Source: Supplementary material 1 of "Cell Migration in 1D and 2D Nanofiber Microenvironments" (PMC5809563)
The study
The authors seed human U251 glioblastoma cells on fibronectin-coated, suspended polystyrene nanofibers about 400 nm in diameter, track cell centroids, and compare migration on a single fiber, on two parallel fibers and on a net of orthogonal fibers, alongside a computer model of migration.

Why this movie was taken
It is one of three example movies, one for each fiber geometry. The file has no descriptive caption. The file order could suggest the single-fiber example, but the cell outline in the frames fits the orthogonal net better, so the geometry is not certain. The cells stably express GFP-actin (green); the fibers are not labelled in this channel. Single-panel widefield fluorescence, 20x air objective, cropped around one cell; other cells may enter the field or be out of focus. 21 frames, 15 min apart; printed clock 00 to 300, read as minutes (5 h). Scale bar 50 µm.

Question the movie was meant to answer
How do the position and shape of a cell on this fiber substrate change, if at all, over 5 h?

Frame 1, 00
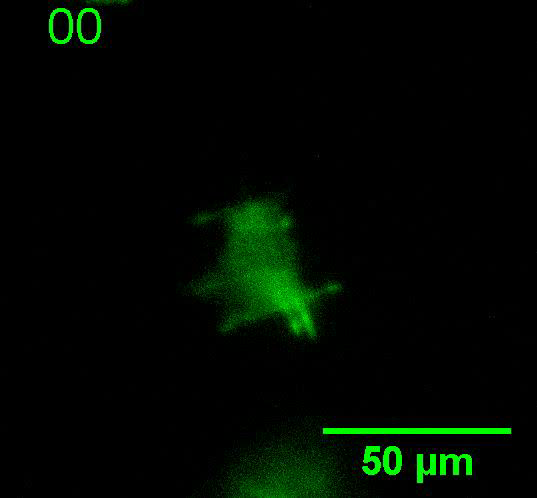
This U251 glioblastoma cell is spread and multipolar, as if stretched between several suspended fibers at once. A cell in this setting can grip only where integrins bind the fibronectin coat; between fibers it has nothing beneath it. Known mechanics of such migration are that actin polymerization pushes protrusions along a fiber, adhesions hold them, and myosin II contracts the actin network to pull the body forward while adhesions at the rear release. The experiment asks how fiber geometry directs that cycle, since a net offers competing directions of pull, whereas a single fiber offers only two.

At the start the cell is about 40 µm long, with a broad body and short arms reaching out on both sides. The side arms run roughly parallel and the strongest prongs point nearly at right angles to them, which fits anchorage to crossing fibers, though the fibers themselves are unseen. GFP-actin is most concentrated in the lower body and its paired prongs, probably bundled, tension-bearing actin near adhesions, although greater cell thickness could also brighten it in widefield. The opposite end is blunt and more diffuse. One frame cannot say which end leads. A blurred second cell lies below, out of focus.

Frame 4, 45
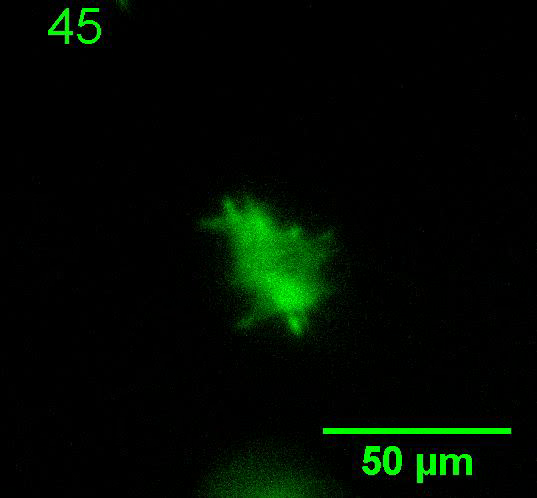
The cell is remodelling its grip without travelling: its body shifts by only about 3 µm in 45 min, while its arms turn over on the scale of one or two 15 min frames. The arm on the right side near the lower end is gone by 15 min, and the long left arm lasts to 30 min before withdrawing. The lower prong lengthens briefly, then shortens to a stub. Meanwhile the formerly blunt upper end puts out thin, actin-containing spikes. A compact GFP-actin focus sits on the upper right flank in every frame, and a small projection appears beside it.

Actin polymerization is probably probing the fibers at both ends, with weakly anchored arms failing under myosin tension. Opposing pulls that nearly cancel would explain so much activity with so little displacement. GFP-actin brightens through the cell, but its summed signal rises by about 40% while the cell's area does not shrink below its starting value, so most of the gain is probably focus or illumination rather than contraction. Only between 30 and 45 min does the cell narrow, losing about 8% of its area, which could reflect slight contraction. Neither end has yet become a stable front.

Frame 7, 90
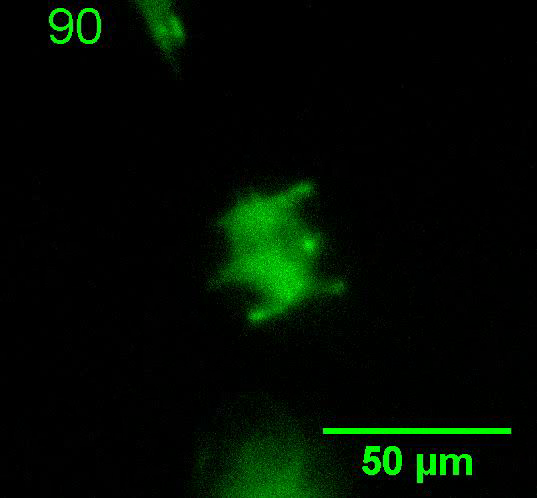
The cell is shifting its hold from its long axis to its flanks, still with little net travel: the body moves only about 3 µm toward its upper end in 45 min. By 60 min it widens and dims, so the slight compaction at 45 min was transient, or partly a focus effect. Paired spikes on the right flank withdraw by 75 min, leaving a bright, compact GFP-actin focus that persists to 90 min. A fainter focus already marked this flank at 45 min, where one of the spikes then arose, so this may be a lasting actin cluster at the spike's base, collapsed spike actin, or an adhesion-linked cluster.

The lower prong is replaced by a sideways arm, the upper-left arm retracts, and a roughly 10 µm arm extends from the upper right between 75 and 90 min. The upper-right and lower-left arms run nearly parallel, probably along neighbouring parallel fibers, and the edges between arms curve inward, as expected when contractile cortex is pinned at its ends. Balanced tension would again explain the small displacement.

A second, elongated cell advances into view from above, about 10 µm over the last 15 min; no contact is visible.

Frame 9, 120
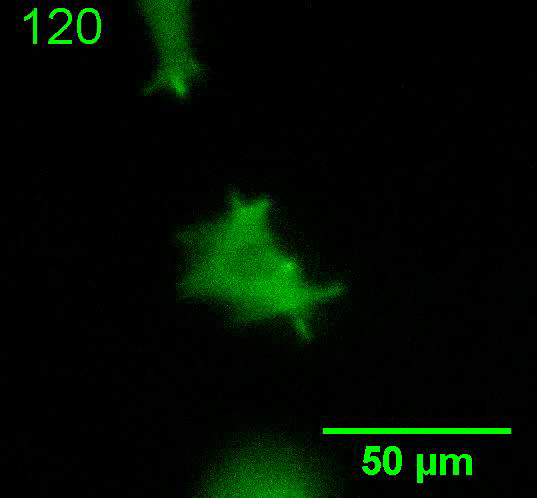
The cell first drops back and then makes its clearest sideways move so far, spreading over its left flank and pulling in its right. By 105 min the body has moved about 4 µm downward, undoing its slight upward drift; between 105 and 120 min it shifts about 5 µm left. The upper-right arm is gone by 105 min and the lower-left arm by 120 min, while a broad, dimmer, probably thinner sheet fills out the left side between two pointed corners, likely held on fibers. Losing hold on the right probably let tension pull the body left.

The lower-right arm's tip stays put as the body draws away, and a new lower spike keeps its tip nearly fixed from 105 min, so both are probably anchored and now resist the move. The GFP-actin focus moves inward about 8 µm, carried with the withdrawing flank, which argues against a fixed adhesion.

The upper neighbour slows to about 4 µm per 15 min and its pointed tip becomes forked and actin-rich, perhaps on meeting a crossing fiber. The cells remain about 28 µm apart.

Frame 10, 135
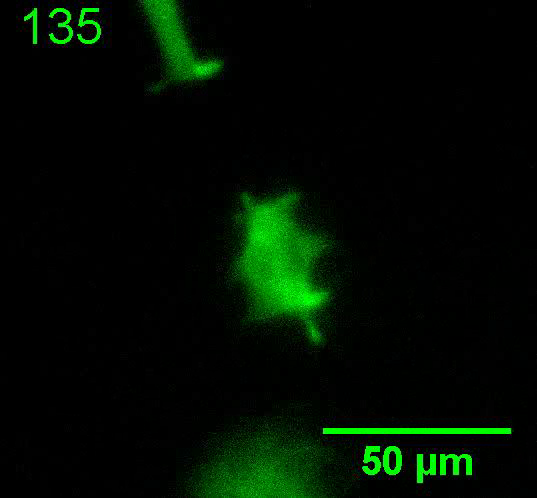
The cell has lost its hold on the left and recoiled, cancelling the leftward move of the previous half hour. Its broad left sheet withdraws by about 17 µm within 15 min, and the body shifts roughly 7 µm right, back toward the lower-right arm and lower spike. Those two apparently outlasted the left adhesions, so myosin tension probably pulled the body toward them. The arm's tip also draws in about 4 µm, so its grip was not absolute. As the cell narrows, GFP-actin brightens through the body and at the base of the thickened arm, fitting gathered, contracted actin, though greater thickness could contribute. A faint new bulge probes the right flank, and the earlier actin focus is no longer distinct.

The upper neighbour's tip pulls back about 4 µm while an actin-rich arm extends sideways, making a T nearly perpendicular to its body. That strengthens the case for a crossing fiber and an orthogonal net. The cells remain apart.

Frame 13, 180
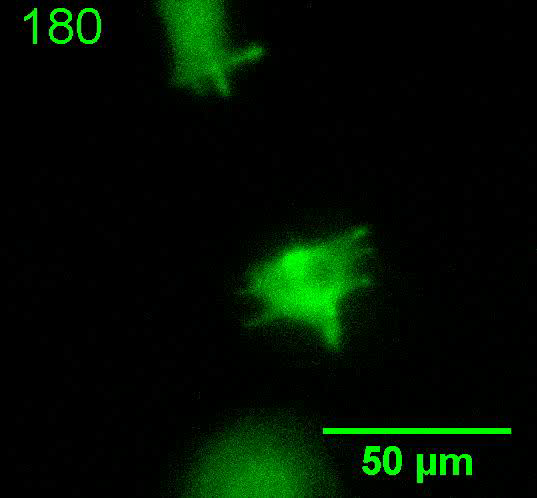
The cell has given up its upper hold and hauled itself toward its lower and right-hand anchors, its largest net move so far. At first it only regrips: by 150 min the lower-right arm is gone and a left arm extends about 7 µm, while the body dims and stays nearly in place. Between 165 and 180 min the upper end collapses by roughly 17 µm, the left arm withdraws, and the body shifts about 9 µm right and downward.

Failure of the upper adhesions probably released stored myosin tension. The compact GFP-actin focus at the new upper edge fits gathered actin from that end, and the brighter body fits contraction, though thickness or focus may contribute. The lower spike, almost stationary and now thicker, is the likely main anchor. New parallel arms on the right suggest fresh grips.

The upper neighbour broadens and swaps side arms with little advance. Its newest arms roughly parallel this cell's, again favouring an orthogonal net.

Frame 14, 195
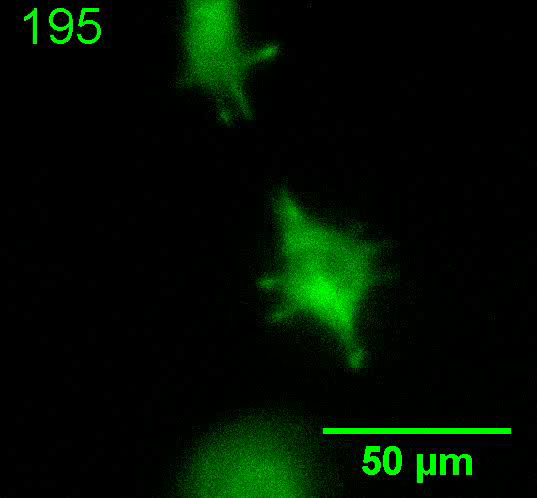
The cell re-extends along its long axis instead of following through on the previous haul. A tapered upper arm grows about 16 µm from the end that had collapsed, and the cell now spans roughly 50 µm from tip to tip. Regrowth this fast fits actin polymerization, probably along a fiber the cell had just released. The compact GFP-actin focus at that edge disappears as the arm forms, so gathered actin may have been recycled or spread into it. GFP-actin is now brightest in the lower body, suggesting contraction centred behind the lower spike.

That spike's tip moves about 7 µm, so it was not the near-fixed anchor I proposed. The side arms now end about 4–8 µm farther right, but the body itself moves only about 3 µm right and 2 µm up, so the cell mainly exchanged its arms rather than travelling. The upper neighbour also moves a few µm right while the blurred lower cell does not. A shared sideways displacement of fibers could contribute, but separate arm turnover in each cell explains it as well.

The neighbour extends paired downward spikes, roughly halving the gap to about 20 µm, without contact.

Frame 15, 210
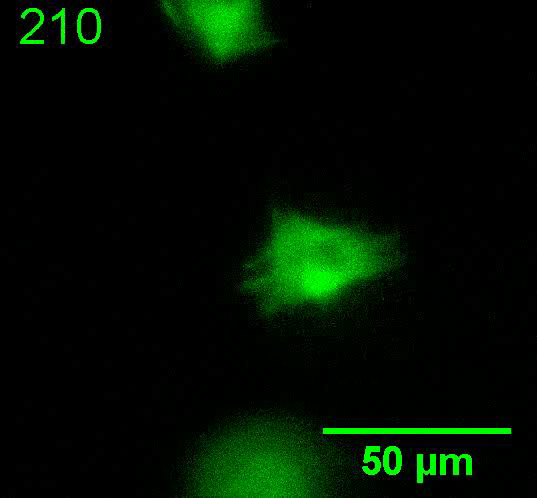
The cell has lost its lower hold and swung its grip from its long axis to its flanks, so the re-extension at 195 did not last. The lower spike, which had already slipped, is gone: that end recoils by about 18 µm within 15 min. The upper arm also shortens into a blunt corner.

The cell now spans about 40 µm from side to side. Its right flank broadens into a dim, probably thin taper, and several short prongs grip or probe on the left. GFP-actin condenses into a compact mass at the lower edge where the spike was rooted, fitting actin hauled in by myosin after adhesion failure, though thickness may add to it. Despite this remodelling the body moves only about 4 µm, mainly upward, probably because the opposing side arms restrain it.

The upper neighbour also withdraws its downward spikes, reopening the gap to about 40 µm. Simultaneous recoil could reflect shared fiber slackening, but the large shape changes favour separate retractions.

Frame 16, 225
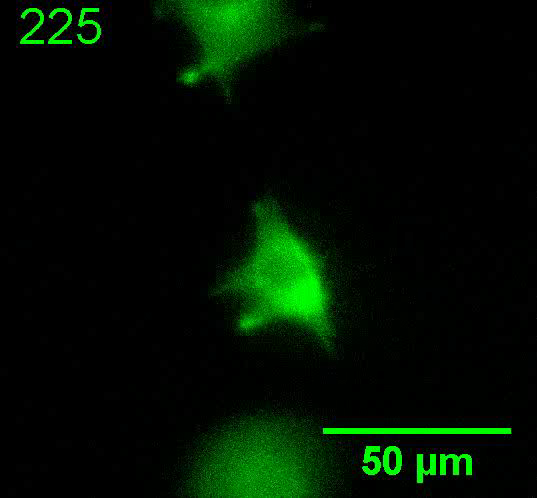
The cell has lost its right-hand hold and recoiled left, a mirror image of the left-sheet failure at 135. The dim right taper withdraws by about 20 µm within 15 min and the body shifts roughly 9 µm left and 5 µm down, as expected if opposing side arms had been holding it in balance. Neither the upper neighbour's body nor the blurred lower cell follows, so shared fiber displacement is an unlikely explanation this time.

The cell also regrips along its long axis: the upper corner becomes a tapered arm, a new lower spike extends about 14 µm, and the left prongs lengthen. One ends in a GFP-actin-rich tip, probably a fresh grip, and the lower edge arches between its two prongs, suggesting tension between anchors. The actin mass persists, now against the smooth right edge, probably with contractile actin gathered from the released flank.

The neighbour sends out downward spikes again, one actin-tipped, narrowing the gap to about 28 µm without contact.

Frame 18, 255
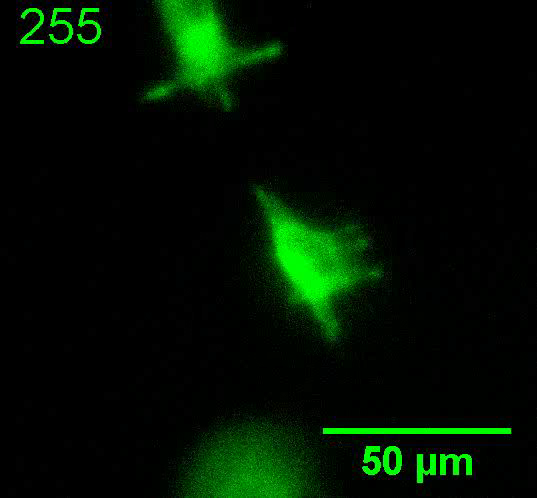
The cell has released its left flank again and pulled itself rightward, while its long-axis anchors hold. By 240 min it grips both sides: the left arm lengthens about 5 µm and a new right spike extends, giving a span near 44 µm with little body movement. The cell spreads and dims, and its GFP-actin mass disperses, so that mass was a transient gathering. The left side then retracts by about 20 µm and the body shifts roughly 9 µm right and 5 µm up. The actin-rich left prong, which I took for a fresh grip, did not last.

The lower tip moves only about 3 µm, so this spike probably anchored the swing. GFP-actin now fills a band roughly 6–9 µm wide along the straight left edge between the upper and lower arms. That is too broad to show a single contractile bundle; it fits cortex and cytoplasm gathered and thickened on the released side, probably under myosin tension. Several short prongs grip or probe on the right.

The neighbour narrows and regrows opposed side arms, nearly parallel to this cell's right arm, supporting an orthogonal net. The cells remain about 21 µm apart.

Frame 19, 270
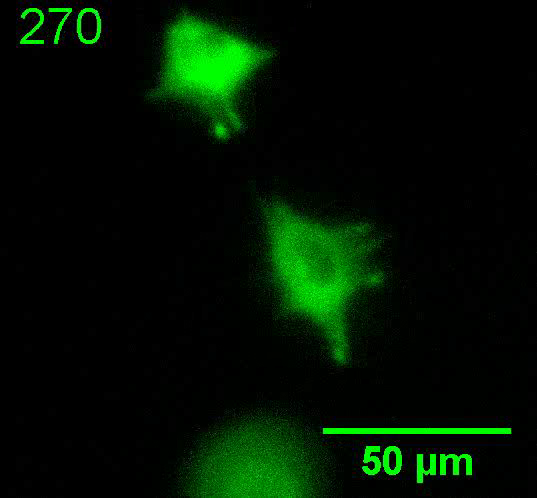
The cell relaxes into a flatter, well-anchored shape after its rightward swing, with only about 2–3 µm of downward body drift. The GFP-actin along its left edge disperses within 15 min, as expected of gathered or thickened material spreading out again. The whole body dims as its area grows by about 14%, and the darker oval seen at its centre in earlier spread frames (210, 240) stands out again, probably the nucleus, which holds less actin; both fit thinning as the cell is stretched between several anchors. The lower spike extends about 6 µm and the short right prong stays nearly fixed with an actin-rich tip, probably a holding grip, while the upper arm fades and blunts.

The upper neighbour instead hauls itself forward. Its trailing end pulls into view and its body compacts and brightens, consistent with myosin contraction. Its side-arm tips stay almost in place as the body advances about 6 µm between them. Two downward spikes, one with an actin-rich tip, reach ahead, but no contact is visible.

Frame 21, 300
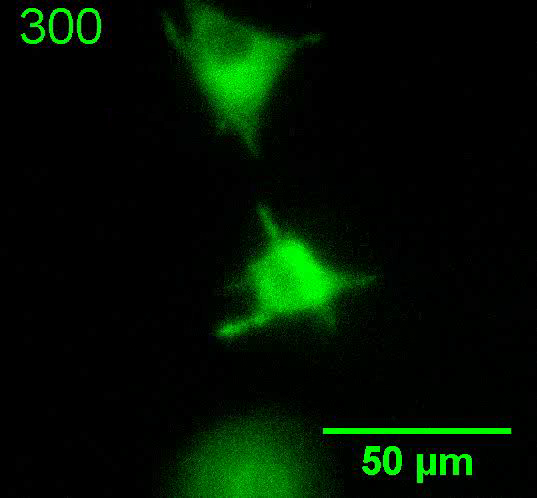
The cell ends the movie by giving up its flattened, spread shape and recoiling left. At 285 min its body has barely moved, but it sends two thin GFP-actin spikes from the upper end and a short lower-left arm. By 300 min the upper-right flank has collapsed, the lower spike is a faint stub, and the body has shifted about 8 µm left and 3 µm down. The lower-left arm meanwhile extends about 15 µm, probably by actin polymerization along a fiber. The right prong's tip draws in only about 1–5 µm as the body retreats, so its grip probably held or slipped slowly. GFP-actin brightens along the released upper-right side, fitting myosin contraction, though greater thickness could contribute.

The upper neighbour extends and loses a long left arm, shifts right and spreads. Opposing spikes approach to about 8 µm at 285 min, then separate to about 13 µm without visible contact.

Over 5 h, the cell repeatedly exchanged anchors and reversed direction. Its side arms kept ending on the same three parallel lines even as the body swung, and its long-axis arms ran almost at right angles to them, consistent with competing pulls on a fixed orthogonal net.

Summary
This U251 cell behaves as if hung from several suspended fibers and shifts position by exchanging grips. In the usual mechanism, actin polymerization extends arms, integrin adhesions hold them to fibronectin, and myosin II pulls on them all at once. The cell would then move when one set of anchors fails. Arms turned over in 15–30 min, but the body drifted only a few µm up to 90 min. It moved down by 105 min, spread left by 120 min, then recoiled right by 135 min as its broad left sheet withdrew. The upper end collapsed between 165 and 180 min, and the body moved about 10 µm right and downward. It re-extended to about 50 µm at 195 min, lost its lower hold at 210 min, and swung left at 225 min and right at 255 min. It flattened at 270 min and recoiled left by 300 min. The movie shows retraction paired with displacement; adhesion failure and myosin tension are inferred.

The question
The movie answers the question clearly for this one cell but only partly for the effect of fiber geometry. The body ended only about 8 µm from its start, right and slightly down (00 and 300), although it swung about 19 µm sideways between 120 and 195 min and its 15 min steps add up to about 80 µm. It stayed multipolar, alternating between broad and spread (120), elongated (195), asymmetric (225) and compact with thin arms (300). Its arms lie along two nearly perpendicular axes throughout, which favours an orthogonal net. The paper's other two example cells keep to a single axis as bipolar shapes, and one travels about 100 µm along it between 90 and 240 min before turning back. The fibers are unseen, and one cell per geometry cannot establish a general effect.

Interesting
Arms return to the same lines. Across 5 h the side-arm tips fall within about 1–2 µm of three parallel lines, roughly 17 and 12 µm apart, and individual sites are reused: the lower-left arm at 300 ends within about 2 µm of its position at 00. The lines probably mark fixed fibers. I am confident of the recurrence, moderately of the cause; imaging labelled fibers with paxillin would test whether crossings or residual matrix mark preferred grips.

GFP-actin gathers on recently released sides (225, 255, 300) and disperses when the cell spreads again (240, 270). From 45 min on, brightness rises as area falls while total signal stays within about 15%, so the cell redistributes or thickens rather than gaining actin. This could be contractile recoil or simply thickness; a cytoplasmic volume marker, a myosin reporter and blebbistatin would separate these.

The neighbour extends spikes toward this cell, but opposing spikes separate after 285 without visible contact. Both cells' arms end farther right at 195, yet neither neighbour nor blurred cell follows the swing at 225. Shared fibers might couple the cells mechanically. My confidence is low; tracking fiber deflection after laser-cutting one cell's arm would test it.

